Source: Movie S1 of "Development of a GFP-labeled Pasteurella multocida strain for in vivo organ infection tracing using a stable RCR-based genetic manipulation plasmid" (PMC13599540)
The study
The authors build a plasmid system for editing the genome of pig isolates of the bacterium Pasteurella multocida, use it to make a strain with a chromosomal GFP gene (15-Pm::GFP), and test that strain for imaging in infected mice.

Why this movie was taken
It tests the strain in a live animal. The liver of an anaesthetised female C57BL/6 mouse is exposed and imaged by spinning-disk confocal microscopy. Kupffer cells (resident liver macrophages) are red, stained with PE-labelled anti-F4/80 antibody given intravenously 30 min before challenge. Bacteria carry GFP (green); the tissue also shows diffuse signal in the green channel, which the paper does not explain. 1 × 10^7 CFU were injected through the tail vein. Single panel, 43 frames; the printed clock runs from 0 to about 14 min 29 s, roughly 20 s per frame if evenly spaced. The exact moment of injection relative to clock zero is not stated. Scale bar 20 µm.

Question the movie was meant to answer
Where are the bacteria in the liver over the first minutes after intravenous injection, and how are they positioned relative to the Kupffer cells over time?

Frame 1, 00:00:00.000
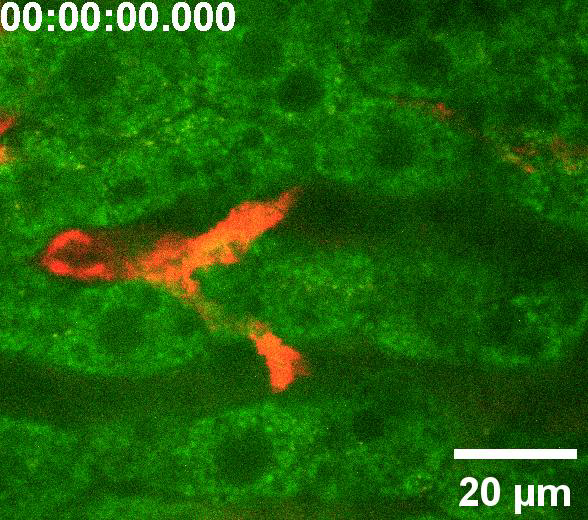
The liver is acting here as a blood filter, with its resident macrophage in place and no bacterium yet identifiable. Hepatocytes form the surrounding plates. Their cytoplasm gives the diffuse GFP-channel signal, probably autofluorescence from flavins and similar molecules, and their round nuclei stay dark. The dark channels between plates, roughly 10 µm wide, are sinusoids, the capillaries through which portal and arterial blood percolates slowly.

An F4/80-labelled Kupffer cell lies in one sinusoid, its body stretched over about 40 µm, and a thin process passes between hepatocytes to a second labelled portion in the neighbouring sinusoid. One cell may therefore sample two blood streams, although the second portion could belong to another macrophage. At the opposite end, F4/80 lines an elongated dark space, about 7 µm long and 3 µm wide, that opens weakly labelled toward the cell body. It could be a nucleus, a fold, an engulfed blood cell, or open blood space between macrophage sheets on facing sinusoid walls.

In other infections, Kupffer cells seize bacteria from flowing blood through complement and scavenger receptors, while some capsules block capture (*Klebsiella*, PMC9342791). The experiment asks whether GFP-labelled *P. multocida* is caught here, and where. No discrete bacterium-like GFP spot stands out in the sinusoids or on the macrophage. The fine specks inside hepatocytes are more likely autofluorescent granules, and the weak overlap within the macrophage is too diffuse to count as uptake.

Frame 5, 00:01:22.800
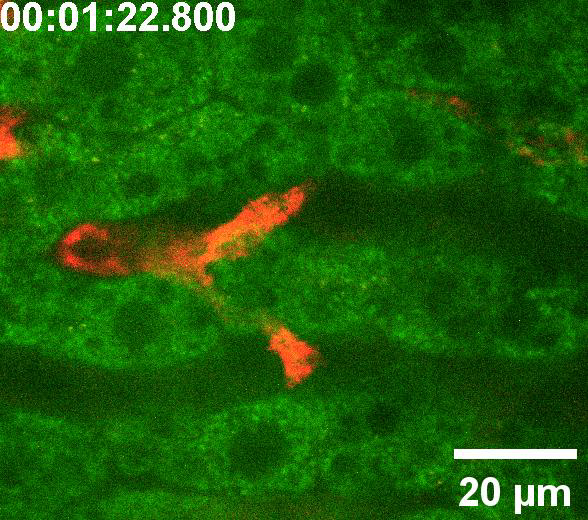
The Kupffer cell stays anchored in its sinusoid and has still caught no recognisable bacterium. Its body, the process between the hepatocytes and the labelled portion in the next sinusoid all shift by 2–3 µm along with the hepatocyte nuclei, so the tissue is drifting, probably through breathing or slow settling, rather than the macrophage crawling. That drift also brings more of another F4/80-positive cell into view at the edge.

The F4/80 signal thins gradually in the middle of the cell body and along the flank of its upper arm, where hepatocyte signal now shows through. The macrophage could be withdrawing thin membrane folds, but a slight change of focal depth explains this as well. The F4/80-lined dark space persists, which argues against a blood cell merely passing by.

No discrete GFP spot lodges in either sinusoid. Bacteria may not have arrived yet, but free-flowing ones could also cross unseen between images 20 s apart; only arrested bacteria would register reliably.

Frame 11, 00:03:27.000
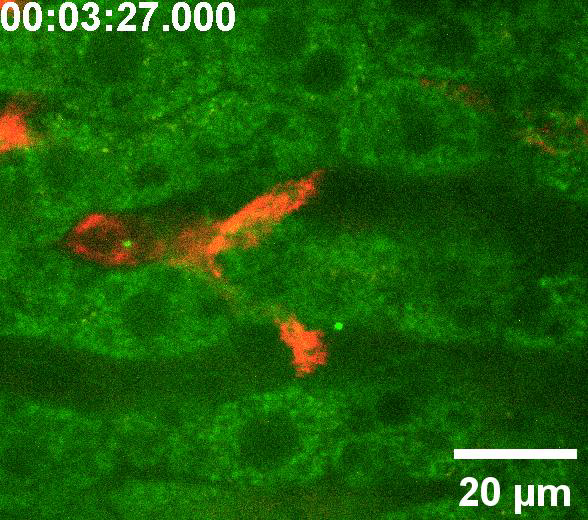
The liver has now begun arresting bacteria, and two GFP-bright spots about 1 µm across, each consistent with one *P. multocida* or a tight cluster, have stopped in different settings. The first lodged by 2 min 4 s on the Kupffer cell, at the F4/80-rich rim of the dark space. Over the next 80 s it moved about 2–3 µm along or just inside that rim, beyond the tissue drift. *P. multocida* is non-motile, so macrophage membrane movement probably carries it, although blood flow nudging a loosely held bacterium could too. Capture is well supported; engulfment is not, because one optical plane cannot separate a surface-bound bacterium from an internalised one.

The second appeared by 2 min 25 s at the neighbouring sinusoid's margin, roughly 3 µm from the F4/80-labelled portion, and has moved only with the tissue. Sinusoidal endothelium may hold it, or a macrophage process too thin or out of plane to detect. Arrest here therefore may not require visible Kupffer contact.

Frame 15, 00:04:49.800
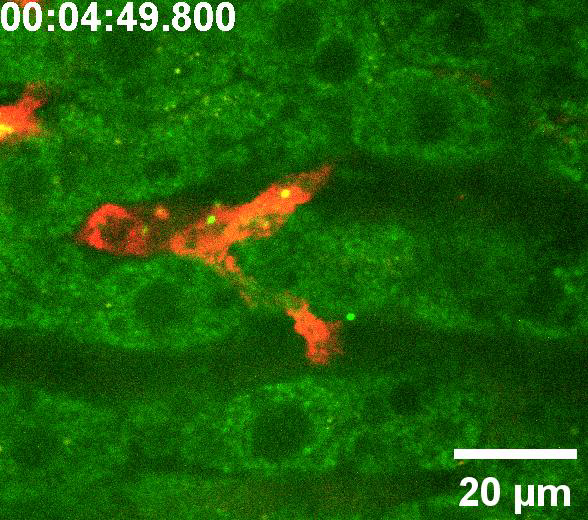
The Kupffer cell is now collecting bacteria at several sites. Supply is visible at 3 min 48 s as a faint curved GFP trace along the neighbouring sinusoid, probably a bacterium carried by blood. At 4 min 8 s and 4 min 29 s, GFP streaks 4–5 µm long touch the tip of the cell's upper arm, probably bacteria tethered and swinging in blood flow during exposure, though a short chain is possible. By 4 min 50 s the streak is gone and a compact spot sits 6–8 µm farther back, within F4/80 signal. In other intravital work Kupffer protrusions grab particles quickly and internalise them over minutes (PMC9525399), so the macrophage may have reeled it in, but a separate capture cannot be excluded.

On the mid-body, a faint spot is recognisable at 4 min 8 s and a brighter bacterium about 2 µm beside it from 4 min 29 s. Another faint spot appears under the arm at 4 min 50 s, and GFP now overlaps the neighbouring Kupffer cell.

The first captured bacterium dims but remains detectable, while the one at the sinusoid margin stays bright and in place, so general bleaching is unlikely. It may be leaving the focal plane; phagosome acidification quenching GFP is only a guess. F4/80 refills the mid-body, through membrane spreading or refocusing, so the earlier thinning was not lasting withdrawal.

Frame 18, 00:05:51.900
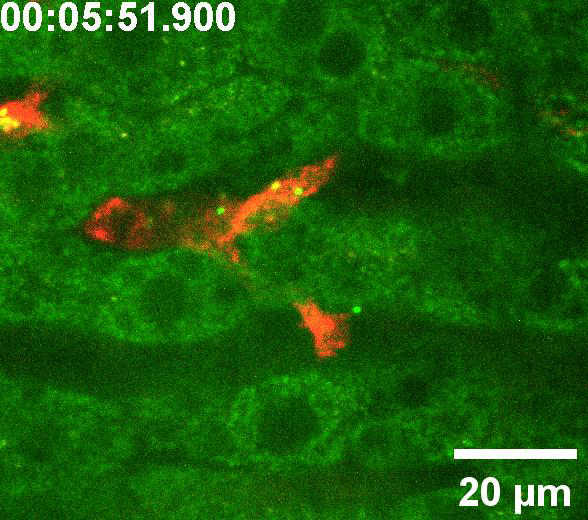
The Kupffer cell keeps what it has caught and adds another bacterium, while others pass it by. The arm bacterium stays in F4/80 signal, shifting only about 1.3 µm relative to the tissue, and the mid-body one moves with the cell. By 5 min 52 s a second spot sits about 4 µm from the first, on the arm's flank. It is probably a new capture, though it could have come into focus or split from a cluster; division is far too slow to separate cells this far in 20 s. The first captured bacterium, now faint, has stopped moving.

Delivery continues: at 5 min 10 s wavy GFP traces, one over 15 µm long, run along the sinusoid off the arm's tip, probably bacteria carried by blood during exposure. In the same image a bacterium rests at the far wall of the neighbouring sinusoid, over 15 µm from visible F4/80, and is gone 20 s later. At 5 min 31 s a GFP cluster with a trailing streak comes within 1–2 µm of the neighbouring F4/80 portion, then is gone, so a close approach need not end in capture. The sinusoid-margin bacterium persists. The edge Kupffer cell shows more GFP-positive spots, partly because drift exposes more of it. Mid-body F4/80 fluctuates between images, favouring focus changes over membrane spreading.

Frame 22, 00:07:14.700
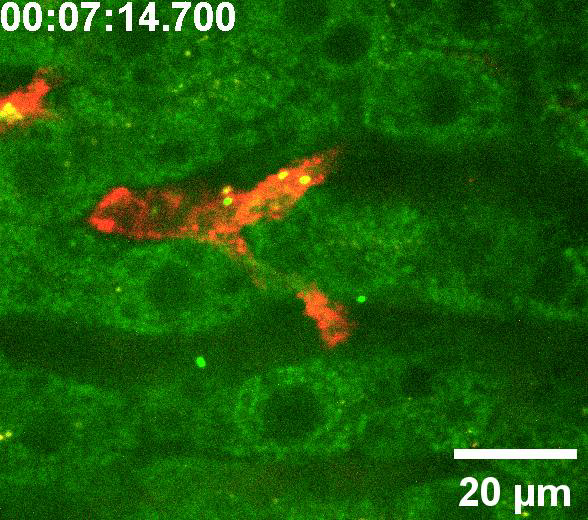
The Kupffer cell now holds its catch firmly, while another bacterium slows in the neighbouring sinusoid without visible macrophage contact. The two arm bacteria and the mid-body one move only with the tissue. The faint spot about 2 µm beside the mid-body bacterium, present in the same place since about 4 min 8 s, brightens sharply by 6 min 54 s. A bacterium that was already there has therefore probably come into focus; no new arrival is needed. F4/80 overlap with the spots increases, but F4/80 dims and recovers across the whole cell, so focus explains this as well as engulfment does.

The new sinusoidal bacterium appears at 6 min 13 s near the far wall, about 20 µm from visible F4/80 and some 6 µm from where one paused briefly at 5 min 10 s. Over the next 62 s it creeps about 3 µm along the vessel relative to the tissue and changes orientation, far slower than free blood flow. It is probably tethered weakly to endothelium and nudged by flow, although an unlabelled leukocyte could carry it. The older sinusoid-margin bacterium stays fixed, supporting arrest without detectable Kupffer contact.

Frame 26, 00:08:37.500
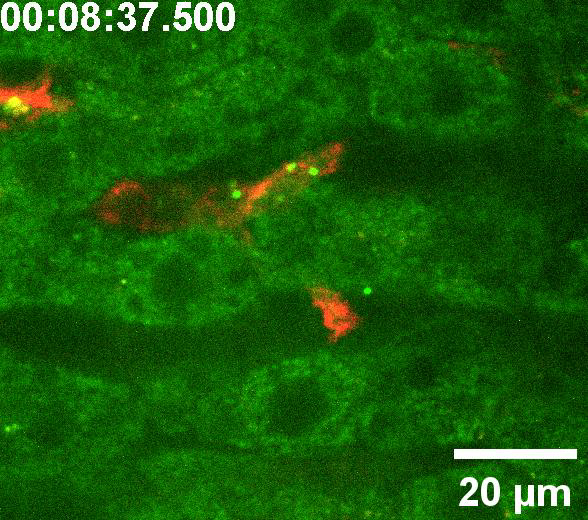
The two adhesion settings now diverge: the Kupffer cell keeps its bacteria, while the slow-moving bacterium in the neighbouring sinusoid is lost. That bacterium is gone by 7 min 35 s and does not reappear when the macrophage returns to similar focus at 7 min 56 s. Blood flow therefore probably broke a weak tether and swept it away, although an unlabelled carrier cell moving off would look the same.

The two arm bacteria and the brighter mid-body one stay within about 1 µm of their places relative to the tissue. The fainter mid-body spot dims and partly recovers with F4/80, fitting focus changes rather than release or digestion. The Kupffer process between hepatocytes fades in the same way, so retraction is not shown. The sinusoid-margin bacterium has now held for over 6 min, so firm arrest without detectable F4/80 contact remains possible.

No new capture or flow streak appears, perhaps because fewer bacteria are circulating, but five snapshots are too few to tell.

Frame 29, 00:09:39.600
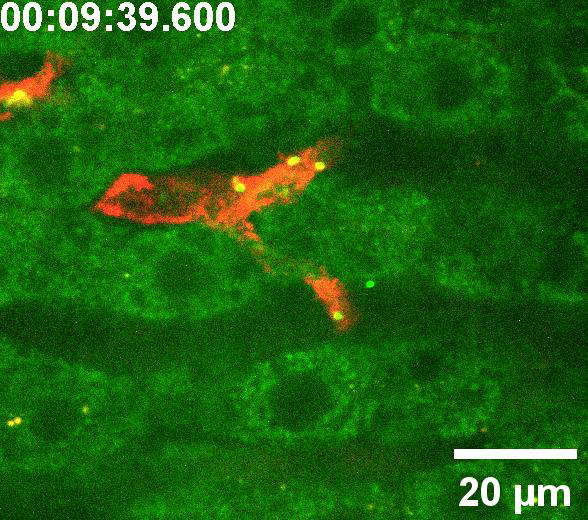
The Kupffer network is still catching bacteria about 9 min into the recording, now on the F4/80-labelled portion in the neighbouring sinusoid. A GFP spot touches that portion's edge at 8 min 58 s. By 9 min 19 s a spot, probably the same bacterium, sits within F4/80 signal about 1.5 µm away relative to the tissue, then holds there. The macrophage may have drawn it in, although the labelled outline also shifts with focus, so engulfment remains unproven. This capture weakens the earlier suggestion that bacterial supply was running down.

F4/80 recovers across the cell, and the process between hepatocytes reappears, reaching nearly to the second portion. Its earlier fading was therefore probably a focus change, and a single macrophage serving both sinusoids becomes more plausible. The fainter mid-body spot recovers too, overlapping F4/80 more. The arm bacteria stay put, and the sinusoid-margin bacterium has held for over 7 min without detectable F4/80 contact.

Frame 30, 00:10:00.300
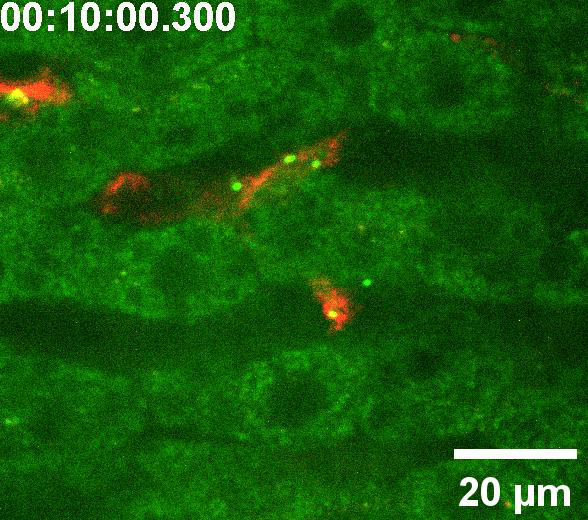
The Kupffer cell keeps its bacteria firmly arrested, and this interval mostly exposes how far their apparent F4/80 overlap depends on focal depth. F4/80 drops across the main body and the process between hepatocytes disappears within 20 s, while hepatocyte granules swap in and out and faint F4/80 appears elsewhere. That pattern fits a small focus shift better than retraction or antigen loss.

Both arm bacteria and the bright mid-body one stay sharp and move only with the tissue, but now lie in weaker F4/80 signal. Probably they sit toward one face of the macrophage, although bacteria in an interior poor in this surface marker could look similar. Earlier overlap is therefore weak evidence of engulfment. The fainter mid-body companion nearly vanishes again, as expected if it lies deeper.

The portion in the neighbouring sinusoid stays bright, with F4/80 now on more sides of its bacterium: possible wrapping, or simply another slice. The sinusoid-margin bacterium holds, its centre nearly 4 µm from visible F4/80.

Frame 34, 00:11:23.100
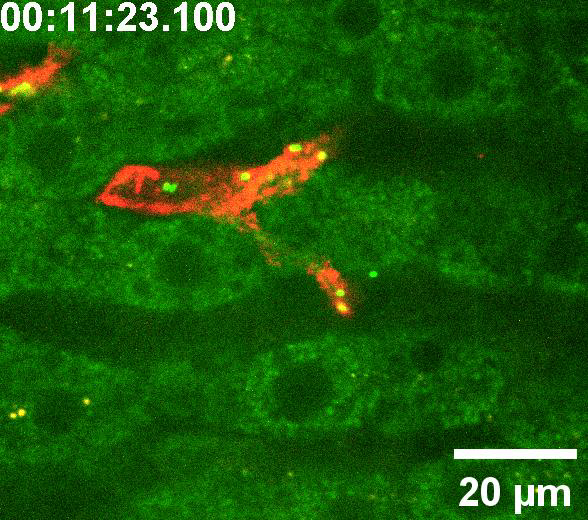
The Kupffer network is still gaining bacteria 11 min into the recording. On the F4/80-labelled portion in the neighbouring sinusoid, a blurred GFP spot hugs the tip at 10 min 21 s and 10 min 42 s, and at 11 min 2 s a sharp second spot appears within F4/80, about 2 µm from the first, and remains. The blurred spot may be this bacterium arriving. No sharp second spot was present at 10 min 0 s, when F4/80 was similarly dim, so new capture is likelier than refocusing, although a separating cluster is possible.

By 11 min 23 s a bright two-lobed GFP spot, probably two adjoining bacteria, lies in the main cell's F4/80-lined space, near an inward fold. It sits within 1 µm of the first captured bacterium, which has been visible there only faintly since about 5 min. Refocusing alone is an unlikely cause: at 9 min 40 s F4/80 was just as bright, yet that old spot was several times dimmer. A fresh pair arriving on the macrophage is likelier. Whether it lies in a membrane pocket or in open blood space cannot be told.

The arm and mid-body bacteria overlap F4/80 again without relocating, confirming that focus governs this measure. The sinusoid-margin bacterium has held for nearly 9 min.

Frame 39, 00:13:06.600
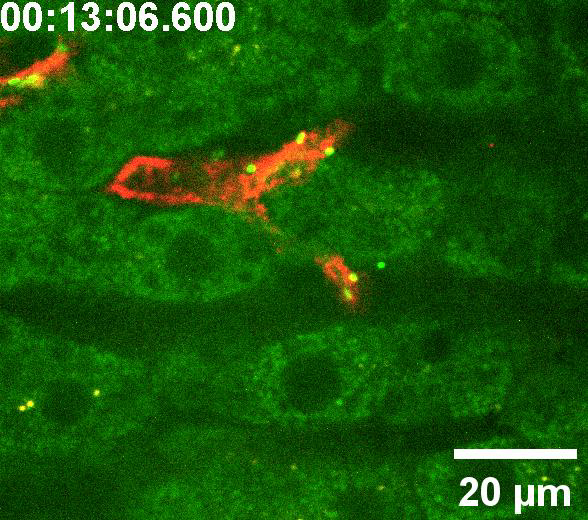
The Kupffer cells keep most of their bacteria, but the pair in the main cell's F4/80-lined space is on the move. It shifts only about 2 µm in the first minute, then about 3 µm between images, travelling some 8 µm toward the arm. By 13 min 7 s it lies blurred at the cell's upper margin. It stays sharp at 12 min 4 s despite dim F4/80, and crosses a region 2–4 µm from F4/80 signal, so secure engulfment is unlikely. Blood flow is probably nudging weakly attached bacteria through open space between F4/80-lined walls, although an unlabelled leukocyte or transport within an F4/80-poor cell interior could do the same. Behind the pair, the first captured bacterium shows again as a faint spot in its old place, so it was not one of the two.

The flank bacterium on the arm tilts steeply without leaving its site, suggesting a hold that permits pivoting, outside or within a loose vacuole. Delivery continues: a faint streak crosses the neighbouring sinusoid and a GFP spot touches the second portion's tip only at 11 min 43 s. Another cluster lingers beside the edge Kupffer cell; by 13 min 7 s a dimmer spot lies at its tip, possibly drawn in. The sinusoid-margin bacterium has held over 10 min.

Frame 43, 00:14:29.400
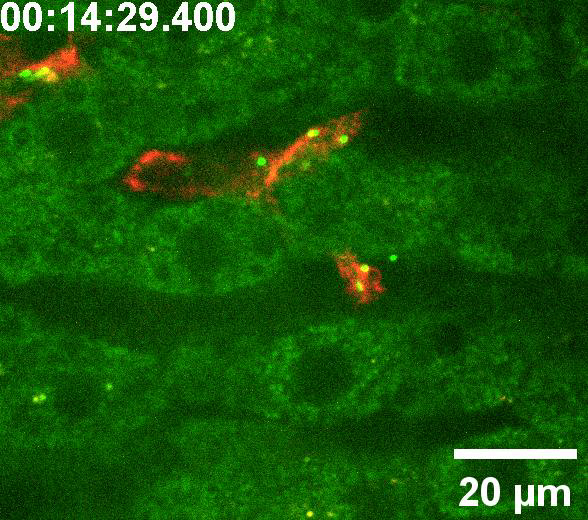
The Kupffer network ends the recording holding most of its bacteria, with no clear new capture in this interval, but the travelling pair is lost. Blurred at 13 min 27 s, it passes beside the mid-body bacterium as an elongated spot outside F4/80 signal at 13 min 48 s, nearly 13 µm from where it first appeared, and is gone 20 s later. Weak attachment at the macrophage's surface, ending in release into the blood, fits best, though loss of focus is possible. The first captured bacterium still shows faintly in its place, so its dimming was not release; it lies deeper or is partly quenched.

The arm and mid-body bacteria keep their places as F4/80 thins around them. The flank one swings back toward the arm's axis, so even minutes after capture it is free to pivot.

The portion in the neighbouring sinusoid widens from 13 min 27 s, when an F4/80-lined lobe appears beside its two retained bacteria and stays. The macrophage is possibly spreading membrane around its catch, although a focus shift could also reveal this lobe. The sinusoid-margin bacterium still lies outside F4/80 after 12 min, through endothelial adhesion or an undetected process. The edge cell's tip spot disappears, weakening my suggestion that it was drawn in. Capture is well supported; engulfment and killing remain unresolved.

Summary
The liver filters blood through sinusoids lined by endothelium and patrolled by Kupffer cells, which remain anchored while the tissue drifts. No bacterium was identifiable at 0 min. From about 2 min, GFP-labelled *P. multocida* arrested on the main Kupffer cell and, separately, at the neighbouring sinusoid's margin. The first captured bacterium shifted about 4 µm, stopped by 5 min and stayed faintly visible there to the end. Between 4 and 6 min, GFP streaks suggested bacteria tethered or carried in blood, and bacteria became fixed on the arm and mid-body. Another crept along the neighbouring sinusoid from 6 min 13 s and was gone by 7 min 35 s, so some adhesion is probably weak. The F4/80-labelled portion in that sinusoid gained bacteria at about 9 and 11 min. A two-lobed spot, probably a pair, appeared in the main cell's F4/80-lined space at 11 min 23 s, crept with increasing speed nearly 13 µm past the mid-body, and was gone by 14 min 9 s. Most bacteria on macrophages remained at 14 min 29 s. F4/80 overlap rose and fell with probable focus shifts, so it reports contact better than uptake.

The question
The movie answers this partly. Arrested bacteria lie within sinusoids, mostly touching or overlapping Kupffer cells, and accumulate there over minutes. The frame at 4 min 50 s shows bacteria on the arm and mid-body; that at 8 min 38 s shows both arm bacteria and the mid-body one; those at 10 min 0 s and 14 min 29 s show one, then two, on the neighbouring F4/80-labelled portion. A minority arrest outside visible F4/80, notably the sinusoid-margin bacterium, 2–4 µm away as focus varies. Some contacts end without capture, as with the travelling pair. Engulfment and killing are unresolved in one optical plane. One field, 20-s sampling and an unknown injection time prevent estimates of capture efficiency or timing after injection.

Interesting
1. A bacterium holds at the sinusoid margin for over 12 min without detectable F4/80 contact. Endothelium may bind *P. multocida* directly. Stable arrest is well supported, its holder is not: encapsulated *Klebsiella* also occasionally settle on the sinusoid wall, where out-of-focus Kupffer cells could not be excluded (PMC9342791). Endothelial labelling with z-stacks, and imaging after Kupffer depletion, would test this.

2. Retention differs on one macrophage: arm bacteria stay GFP-bright for 8–10 min and the flank one pivots in place, while the pair travels and is lost. The arm bacteria may remain on the surface or in a loose, little-acidified vacuole; in healthy mice Kupffer cells take up to 10 min to internalise particles (PMC9525399), so the movie may end too early. *P. multocida* capsule could also delay uptake. Confidence in persistence is high, in cause low. An acid-tolerant GFP paired with a pH-sensitive dye, antibody against exposed bacteria, and an acapsular mutant would separate these possibilities.

3. An F4/80-labelled process runs between hepatocytes toward a second bacteria-catching portion, best seen at 0 min and 4 min 50 s. One Kupffer cell may sample two sinusoids. Confidence is moderate, because the process fades with focus and two cells could abut. Sparse cytoplasmic labelling with 3D imaging, or photobleaching one portion, would test continuity.

